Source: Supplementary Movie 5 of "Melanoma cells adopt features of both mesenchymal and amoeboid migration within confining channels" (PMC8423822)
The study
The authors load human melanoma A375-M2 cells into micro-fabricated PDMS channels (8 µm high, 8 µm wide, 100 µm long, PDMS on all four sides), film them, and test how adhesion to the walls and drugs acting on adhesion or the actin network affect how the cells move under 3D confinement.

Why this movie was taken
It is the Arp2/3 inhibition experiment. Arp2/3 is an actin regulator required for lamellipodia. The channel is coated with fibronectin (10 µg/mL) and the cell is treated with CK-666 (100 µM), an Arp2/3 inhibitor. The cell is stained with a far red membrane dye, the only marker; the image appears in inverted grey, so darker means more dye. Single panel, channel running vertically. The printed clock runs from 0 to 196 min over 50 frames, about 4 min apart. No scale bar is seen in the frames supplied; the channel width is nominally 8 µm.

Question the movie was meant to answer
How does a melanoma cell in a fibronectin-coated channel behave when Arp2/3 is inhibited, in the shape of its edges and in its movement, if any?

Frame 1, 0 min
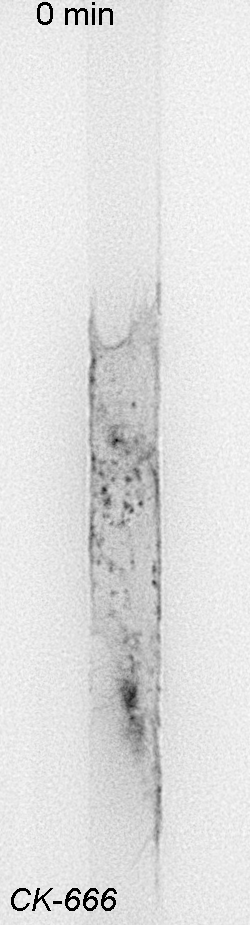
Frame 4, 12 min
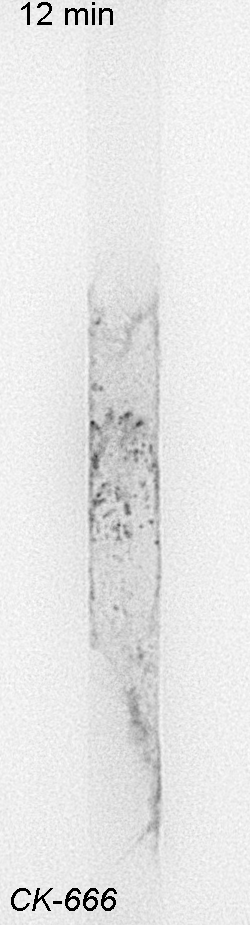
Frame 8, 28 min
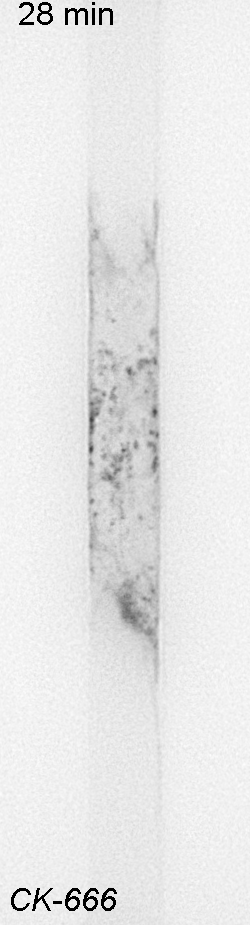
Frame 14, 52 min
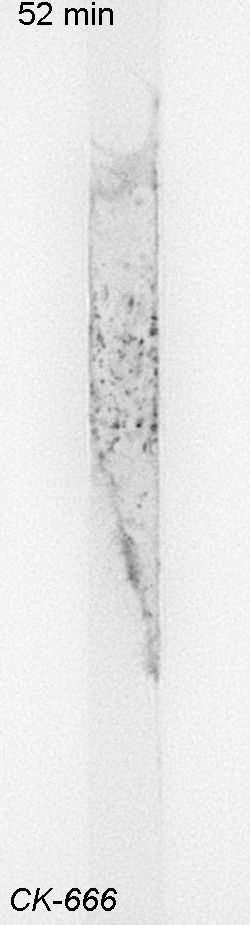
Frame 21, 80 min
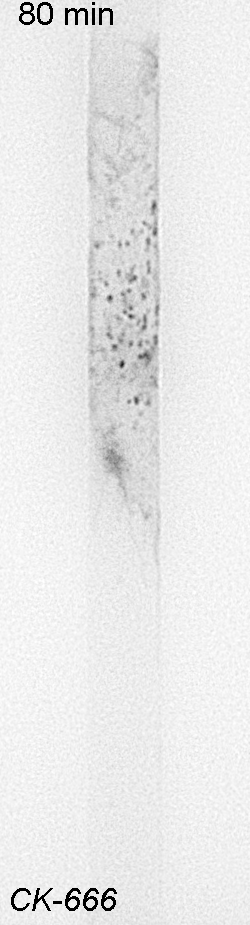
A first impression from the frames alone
The front may advance by bridging over and enclosing a gap, not only by filling an open arc. Seen: at 44 min a strand rises from the concave edge in mid-channel and separates a pocket from the rest of the front. At 48 min the pocket is a rounded clear area roughly 3-4 µm across (taking the channel as 8 µm wide). Membrane borders it on both sides and at its base, and a faint arch may cross ahead of it. At 52 min the base is filled and a new arc hangs farther forward; a faint rounded body about 1 µm wide lies just behind the filled zone, though this frame is softer. Known: without Arp2/3, cells can extend filopodia and fill the spaces between them. Inference: here strands from the corner and mid-edge may meet, enclose a lacuna of medium and seal it, so the membrane advances in jumps. Some medium might be swallowed in the process. An open cleft at another depth would look similar in one focal plane.

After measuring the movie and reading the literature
Looped strands at a cell front, then filling
In one melanoma cell treated with an Arp2/3 blocker, thin strands at the front outlined a clear pocket of about 3 by 4 micrometres that was filled four minutes later, but one focal plane cannot show that the pocket was sealed, and filling of space between filopodia without Arp2/3 is already known.

This is one event in one cell, and the tests that would settle it (a z-stack, a fluid dye, faster frames) cannot be run on this file.

Without Arp2/3 activity a cell cannot make an ordinary lamellipodium, and this melanoma cell moves up its channel with a concave front edged by thin strands. The question is whether it sometimes bridges a gap, encloses it and seals it.

The pixels support what the first reader saw. At 44 min a strong mid-channel strand divides the front; the left pocket is open by an escape-path test, though a faint arch there exceeds its own null [17, 39]. At 48 min the pocket measures about 3 by 4 µm, and its barrier exceeds 24 empty-medium controls at all four smoothings [39]. The arch is weak: 5.4 grey levels, null maximum 4.3 [17]. At 52 min the site reaches body level and stays there [39]. So open, closed in projection, filled: the order bridging predicts.

Several things hold that reading back. The paper labels this cell's plane 'Middle' [35], on a widefield microscope [32], in a channel 8 µm high. Strands at different depths can cross in such an image; an X of strands stands ahead of the edge at 36 min [9]. The pocket is no hazier than plainly open notches [23], which shows neither a lid nor its absence. The notch base moves forward in every frame from 36 to 52 min, by eye [9], as open-arc filling would. Of four enclosed-looking gaps, two filled promptly and stayed filled, one partly filled and reopened, and one filled unevenly over about 12 min [39]. The loop detector also has false positives at open notches and scores dim real blebs low [36].

Frame 14 needs care. Its noise is lower than its neighbours' by about √2, as in frames 8 and 16 only [31], so it may average two source images; its new arc and dark band need not share one moment or depth. The fill does not depend on it. The small body in that frame is beside the former pocket, so nothing shows swallowed medium.

No other CK-666 movie exists; frames sampled from the other four show blebs or ragged edges, with other markers or treatments [12-15].

The paper reports filopodia and fast movement; Fig. 6B ends at 36 min and the text read says nothing of gaps [16, 35]. The nearest known result is in Arp3-deleted fibroblasts, whose filopodia serve as tracks for cytoplasm advancing between them [33]. What is left as new is only the pocket outlined on all sides, in a channel. I put crossing strands plus base filling at about 70% and true bridging at about 15%.

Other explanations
1. True bridging: strands join ahead, enclose the gap in 3D and seal it (about 15%). For: open-closed-filled order at one site [39]; an earlier gap (36-40 min) also filled [39]. Against: one plane, 8 µm-high channel, weak arch, 1 of 4 gaps reopened and 1 filled slowly [39].
2. Sheet on floor or ceiling growing over the notch, seen out of focus (about 10%). For: haze, faint veil ahead at 52-60 min [9]. Against: pocket haze no greater than open notches [23].
3. Fluid swallowed as a macropinosome (under 3%). Against: no pale remnant at the site; the small body is off to the side [9, 39].
4. Noise or processing (under 5% for the pocket). Frame 14 may be composite, but the fill persists in frames 15-17 [31, 39].

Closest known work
Nearest: PMC7882613 (opened, passages) [25, 33]. Arp3-deleted fibroblasts put out long filopodia that 'served as tracks for the advancement of cytoplasm in between them', with many concave edges dependent on FMNL2/3. Same: filopodia first, filling between, concave edges, no Arp2/3. Differs: flat fibronectin, genetic loss, no closed loop in the passages read. Left as new: the pocket outlined on all sides in projection, in a channel, in 1 cell.
PMC8355319 (opened, passages) [34]: macropinosomes form mostly where ruffles collide; filopodial 'tent poles' also discussed. Same: membrane encloses fluid. Differs: macrophages, sealing shown in 3D.
PMC12117036 (not opened, abstract start) [37]: espin-driven filopodia promote confined migration. Same: filopodia under confinement. Differs: no Arp2/3 block in the part seen.
PMC4072770 (not opened, abstract start) [19]: Arp2/3 inhibition gives amoeboid-like protrusions in MCF10A. Same: Arp2/3 block. Differs: protrusion type.

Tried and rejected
- Pocket haze as a lid test: no difference from open notches [17, 23].
- Automatic front tracking for jumps: left band y 212, 174, 178, 174, 152, 142 over 32-52 min looks stepped, but it catches strands and fails after frame 20; neither proves nor excludes jumps [18].
- Frame 14 as a blend of frames 13 and 15: rejected, noise correlation under 0.03 [31].
- First merge-tree null (included wall and trailing fibres) was contaminated; replaced by empty medium [23, 31].
- Swallowed vacuole: no pale remnant at the site [9, 39].

